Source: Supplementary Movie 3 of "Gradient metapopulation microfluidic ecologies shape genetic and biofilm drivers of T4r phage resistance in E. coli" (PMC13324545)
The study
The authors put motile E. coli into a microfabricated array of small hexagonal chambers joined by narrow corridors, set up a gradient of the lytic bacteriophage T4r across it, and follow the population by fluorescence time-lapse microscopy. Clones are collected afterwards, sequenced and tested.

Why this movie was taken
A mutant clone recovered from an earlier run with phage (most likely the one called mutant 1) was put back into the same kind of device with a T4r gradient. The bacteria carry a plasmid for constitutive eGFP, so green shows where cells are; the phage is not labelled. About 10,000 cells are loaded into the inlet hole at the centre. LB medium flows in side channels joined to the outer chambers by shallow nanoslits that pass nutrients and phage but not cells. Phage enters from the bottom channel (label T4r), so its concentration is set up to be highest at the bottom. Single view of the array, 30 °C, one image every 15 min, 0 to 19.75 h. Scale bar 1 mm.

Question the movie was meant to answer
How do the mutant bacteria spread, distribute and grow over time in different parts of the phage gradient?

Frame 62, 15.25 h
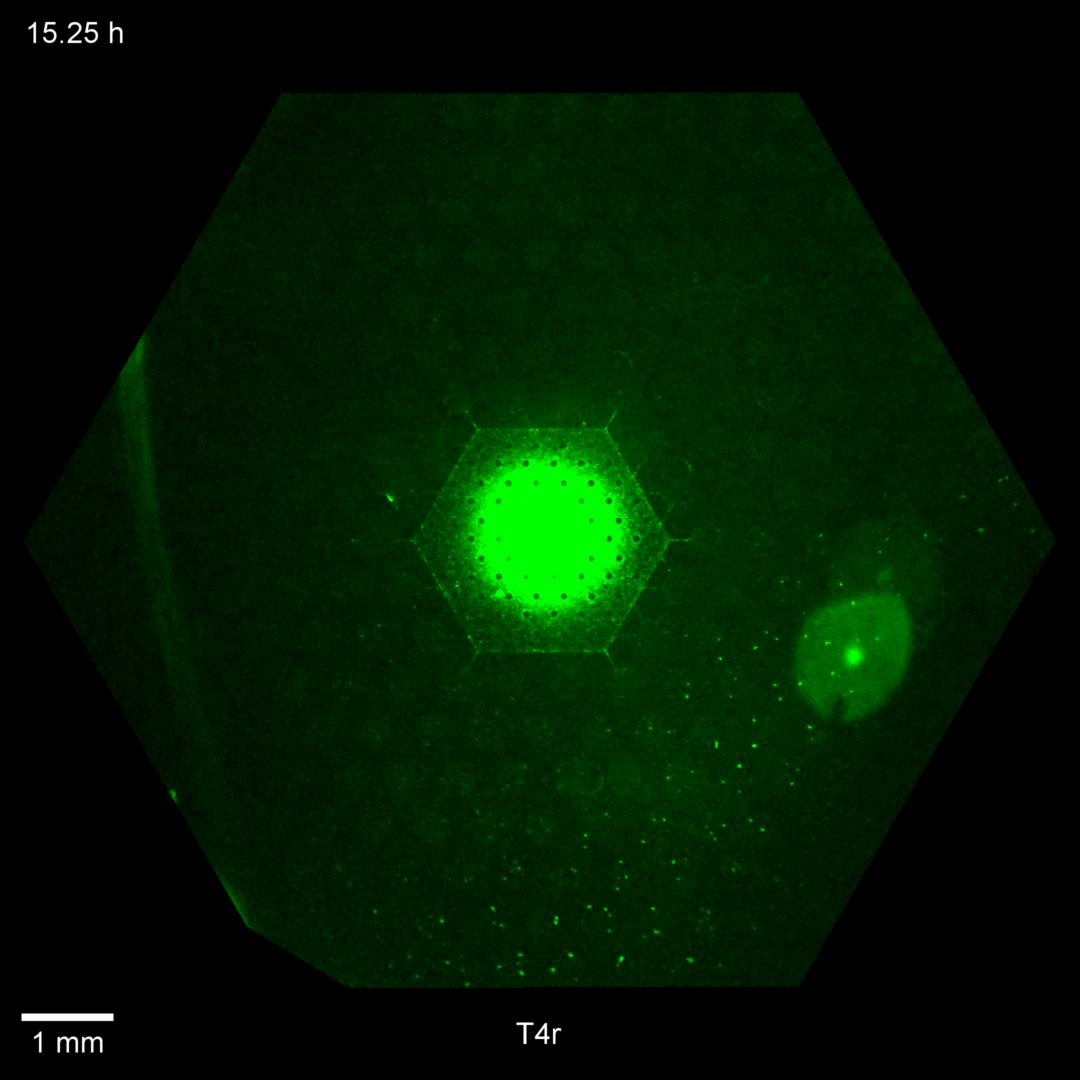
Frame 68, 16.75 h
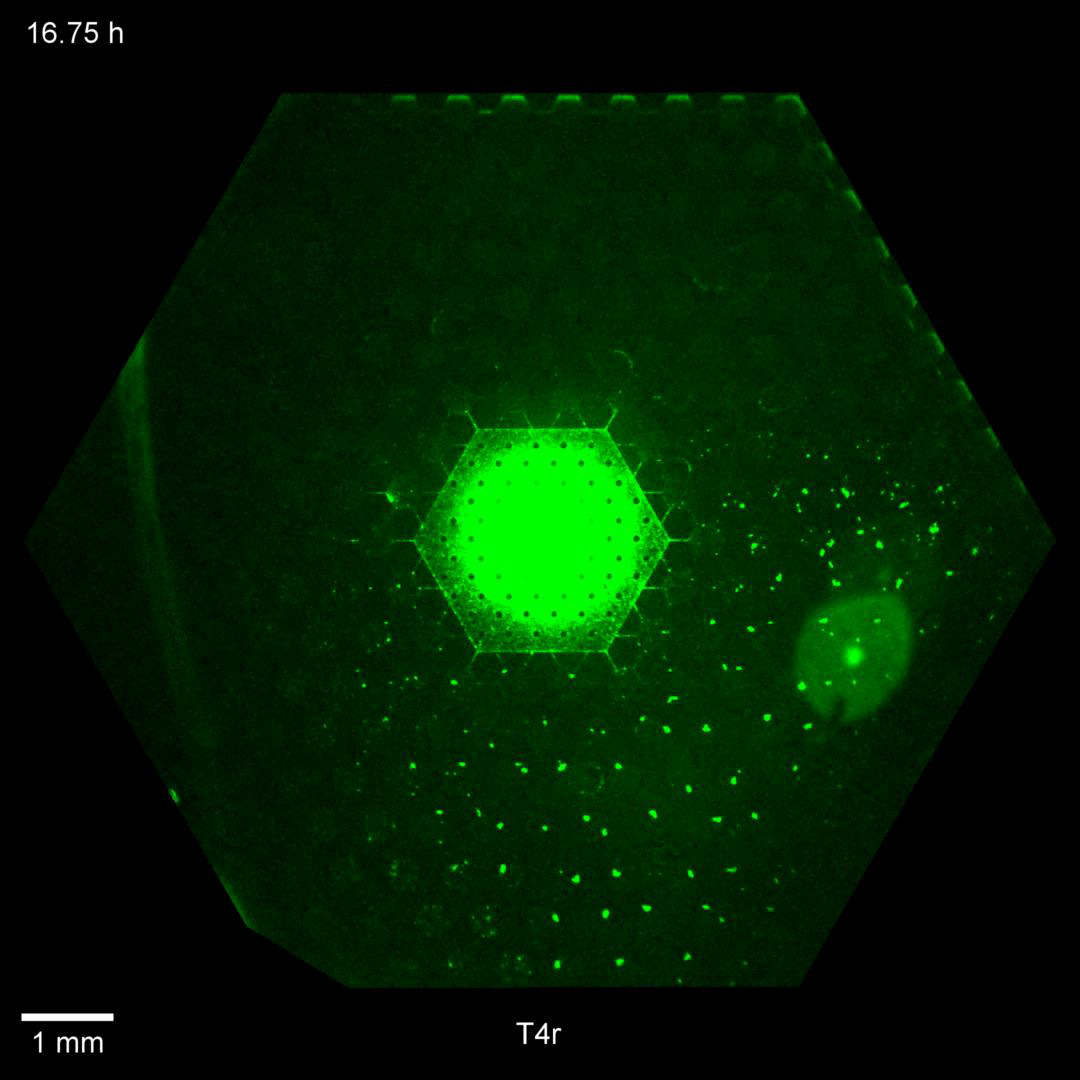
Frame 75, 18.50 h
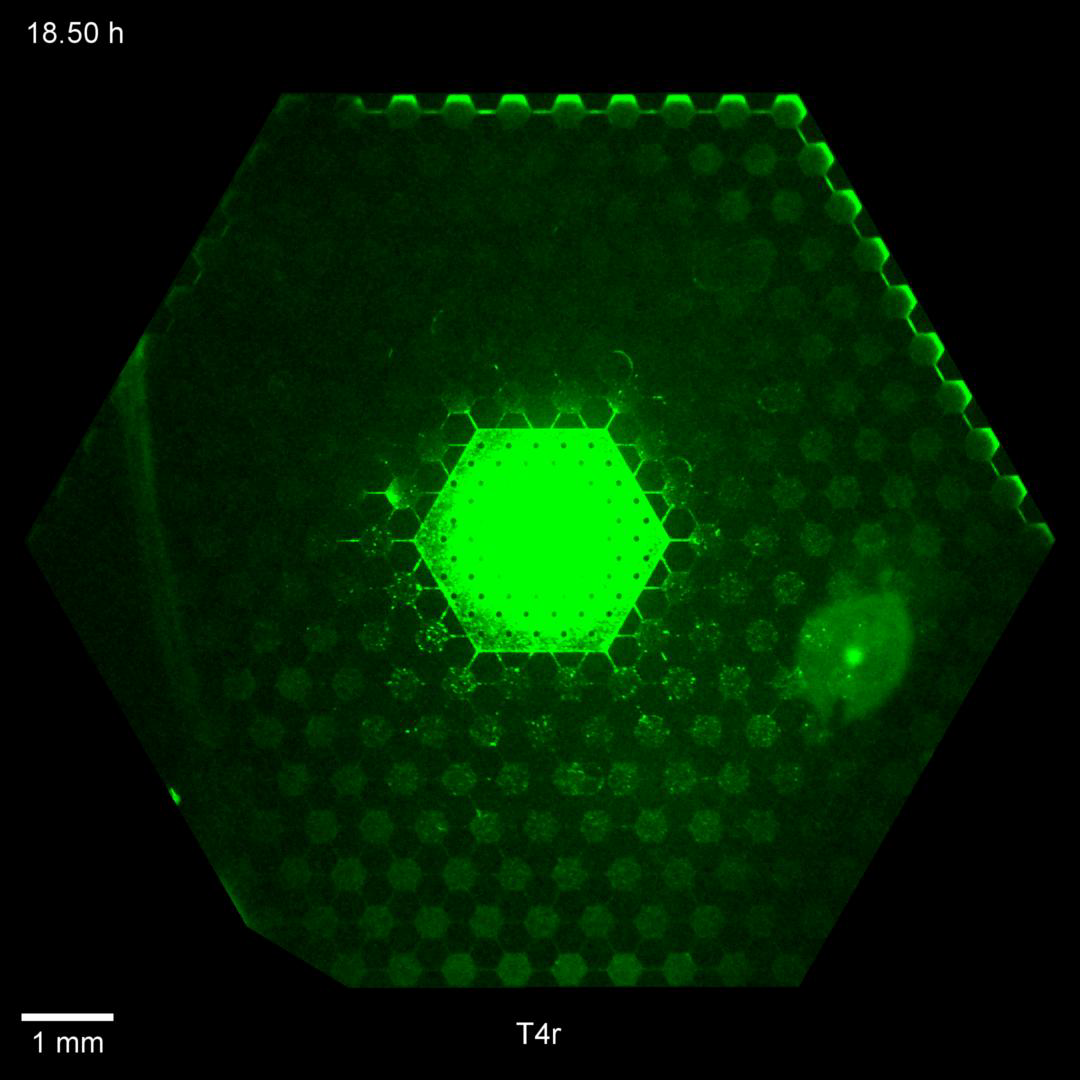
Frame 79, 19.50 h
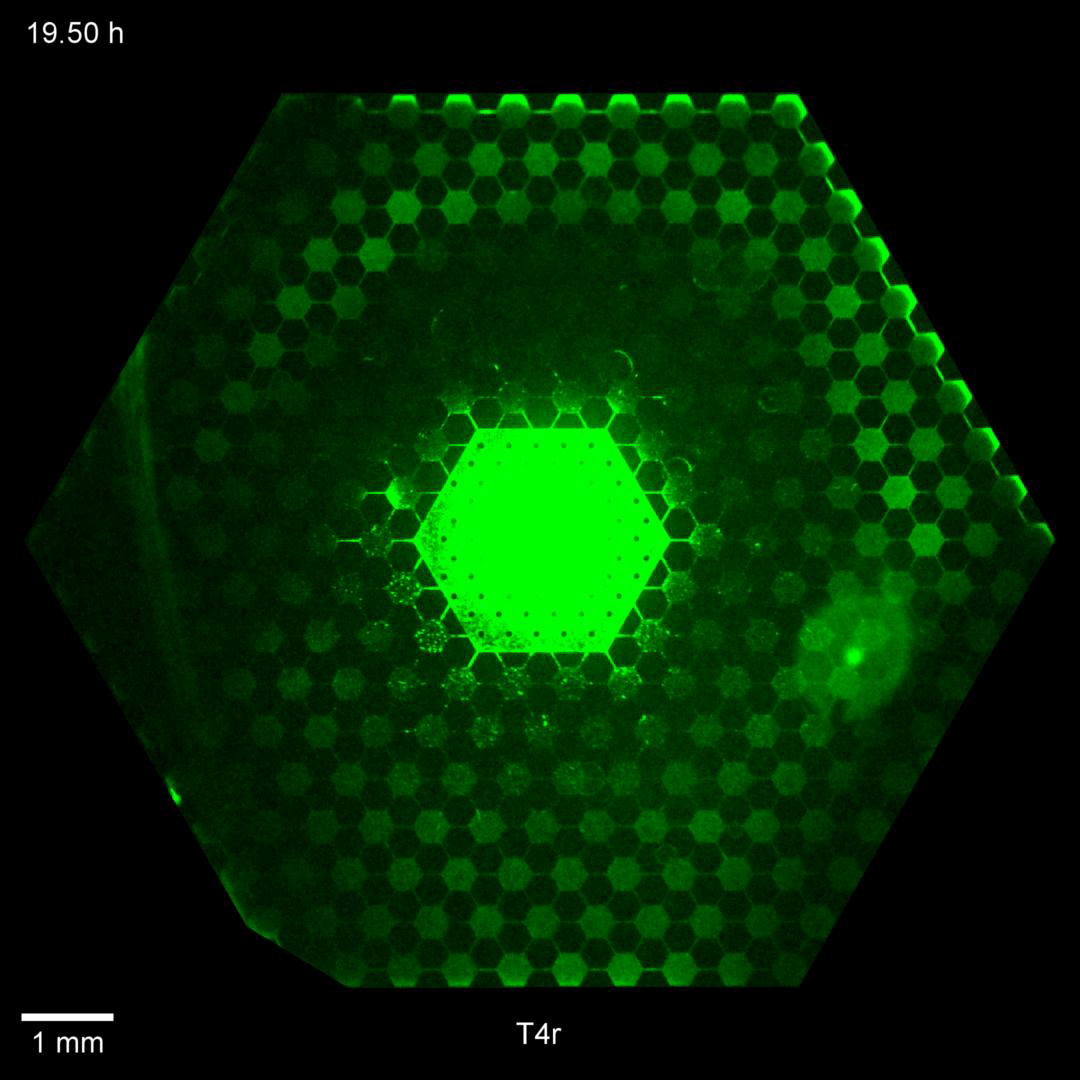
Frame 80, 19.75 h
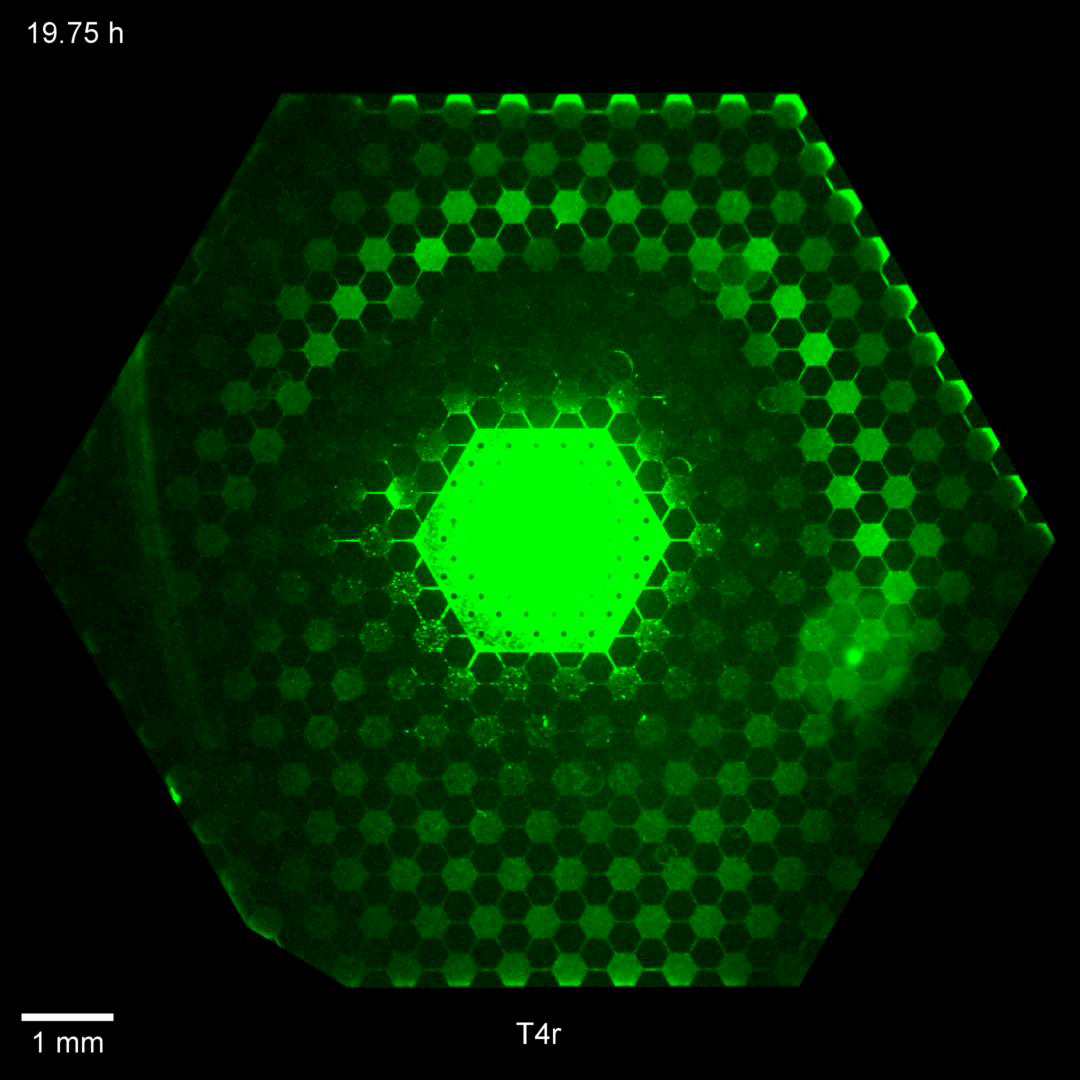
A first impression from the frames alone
A collective band moves inward, away from the LB supply and toward the crowded centre. Seen: after hours of accumulation at the LB slits, an arc of bright chambers lies inside three edges at 19.50 h and about one row deeper at 19.75 h, while the edge cells and chambers behind it dim, so cells are moving. Established: chemotactic bands follow gradients made by consumption. The puzzle (inference): LB enters at the edges and a dense population sits at the centre, so simple nutrient attraction should hold cells at the slits. Cells may have switched to a second attractant still present inside, be drawn by a signal from the centre, or be fleeing a waste product, low oxygen or altered supply at the edge.

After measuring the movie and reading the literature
Bacteria leave the food edge, sweeping inward
In one 20-hour experiment, E. coli that had piled up beside the nutrient slits on the low-phage side left them as a curved band moving inward at roughly half a micrometre per second; why they left was not tested, though following nutrients left over in the sparse zone inside is the likeliest reason.

The cause of this movement is untested. No nutrient, oxygen or waste was measured, there is no chemotaxis mutant or flow log, and there is one run of this strain. The movement itself is well shown.

For several hours cells collect along the top and upper-right slits, on the low-phage side. At 19.25 h this stops, and in the next two frames a bright arc forms inside and moves deeper. On the top edge the maximum shifts from the slit row to rows 1-2 and then rows 2-3. The gaining chambers lie at radius 4.33, 3.95 and 3.51 mm, giving 0.4-0.5 um/s from two steps. Nine of 24 sectors gained strongly, and the slit row behind fell by at least 4 counts in 8 of these 9, and by no more than 2 in the other 15. In the last step 35 far-half chambers fell and 33 rose.

Cells moved: one chamber brightened 7.4-fold in 15 min, far faster than the far half's 1.2 doublings per hour. Yet measured loss covers only about a third of the gain, so growth, unclipping or unseen arrivals also contribute.

The first reader's puzzle is weaker than it looks. The interior was filled during a 20 h pre-run, and the authors stress rapid local consumption. A crowd behind slow slits can exhaust its surroundings and create a gradient rising inward, where cells were few. I give this about 65%. Band gain tracks slit crowding (rank correlation 0.78). Its relation to interior emptiness is less certain: -0.35 and not significant alone, -0.63 after allowing for slit density, with non-independent sectors and phage dose covarying. Left-hand sectors with an empty interior gained little, and the upper-left arc has no dense slit row behind it. The band does not narrow, so its shape does not separate attraction from repulsion. Oxygen, waste, a central signal or a flow change remain open.

The ancestor run, the only other experiment on film, shows no such wave (0 of 1), but differs in strain and history and is heavily saturated, and my comparison metric is weak at longer lags.

The paper reports typical chemotactic waves in this movie, and Fig 5a at 19.5 h displays the arc. It describes movement to the slits, not away. The nearest paper I opened, PMC4032360, shows E. coli waves reflecting and fronts reversing in patch arrays. What remains is departure from a supplied edge, seen once. From memory, overlapping authors described waves launched inward from a nanoslit perimeter; I could not retrieve it. I score this as a real but ordinary case of a known kind.

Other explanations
None of rivals 1-4 was tested; all would show the same movement.
1. Departure driven mainly by oxygen (about 12%). For: dense slit crowds can deplete oxygen. Against: the lid is gas permeable everywhere, so the supply is not edge-only.
2. Repulsion by waste, pH or another product at the crowded edge (about 10%). For: departure when slit density peaks. Against: nothing measured. The band brightens but does not narrow (radial SD 0.28, 0.26, 0.28 mm), so its width does not favour attraction over repulsion.
3. Attraction to a signal from the central crowd (about 5%). For: the direction. Against: the centre was crowded well before the arc, which starts at the edge; free circle fits are centred 0.25-0.6 mm from the device centre. Not excluded.
4. Change in side-channel flow or supply (about 5%). A stopped LB channel could trigger departure from the edges it feeds. No flow log exists; not excluded.
5. Local growth only: rejected, 7.4-fold in 15 min plus loss behind.
6. Outward wave from the centre: unlikely, rows between centre and band stayed low at frames 77-79 while outer rows emptied; but sparse outward swimmers and the saturated disc cannot be followed.
7. Lamp, gain, focus or compression artefact: rejected, adjacent rows change in opposite directions.

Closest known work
Nearest opened: PMC4032360 (van Vliet 2014, passages). E. coli in microfabricated patch arrays form successive travelling waves; colliding waves reflect, refract or stop, reversing within 10 min, or about 1 h in earlier work after a stationary population formed; expansion fronts can reverse before contact, through chemical interactions. Same: collective reversal in connected chambers. Differs: 1D arrays, colliding populations, medium not refreshed. Left as new: departure from a continuously supplied edge after hours of accumulation, in a 2D array, once.
PMC8536744 (opened at passages): travelling bands in self-generated nutrient gradients in one microchannel; the passages found describe no return from a supplied end.
PMC10491576 (opened at passages): theory in which chemotactic waves may oscillate back and forth with the imposed gradient.
PMC8903832, PMC5988668, PMC3789734: abstract openings only; migration by self-generated gradients or self-secreted attractant.
Lead recalled from memory, not verified: Morris et al., New J Phys about 2017, 'Bacterial population solitary waves can defeat rings of funnels', overlapping authors, waves launched back inward from a nanoslit perimeter after accumulation. The title search did not return it. If correct, little is left as new.

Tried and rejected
Tested and not accounting for the arc: lamp or display change, repeated frames, saturation, purely local growth. Background is dimmer on the left (row 0 about 18-23 versus 27 counts), so left-hand amplitudes are somewhat understated. An excess-centroid measure did not show steady inward movement (top 1.40, 1.24, 1.26, 1.53 mm) because weak interior signal biases it in early frames; row profiles and gain radius were used instead. Circle-versus-hexagon did not decide the band's centre: radius and edge-distance SD were similar (about 0.28 and 0.30 mm), and the misfit to a circle grew (0.21, 0.23, 0.26 mm). My earlier statement that the band sharpens is withdrawn: it brightens without narrowing. The fall/rise metric was weak outside one- and two-frame lags.

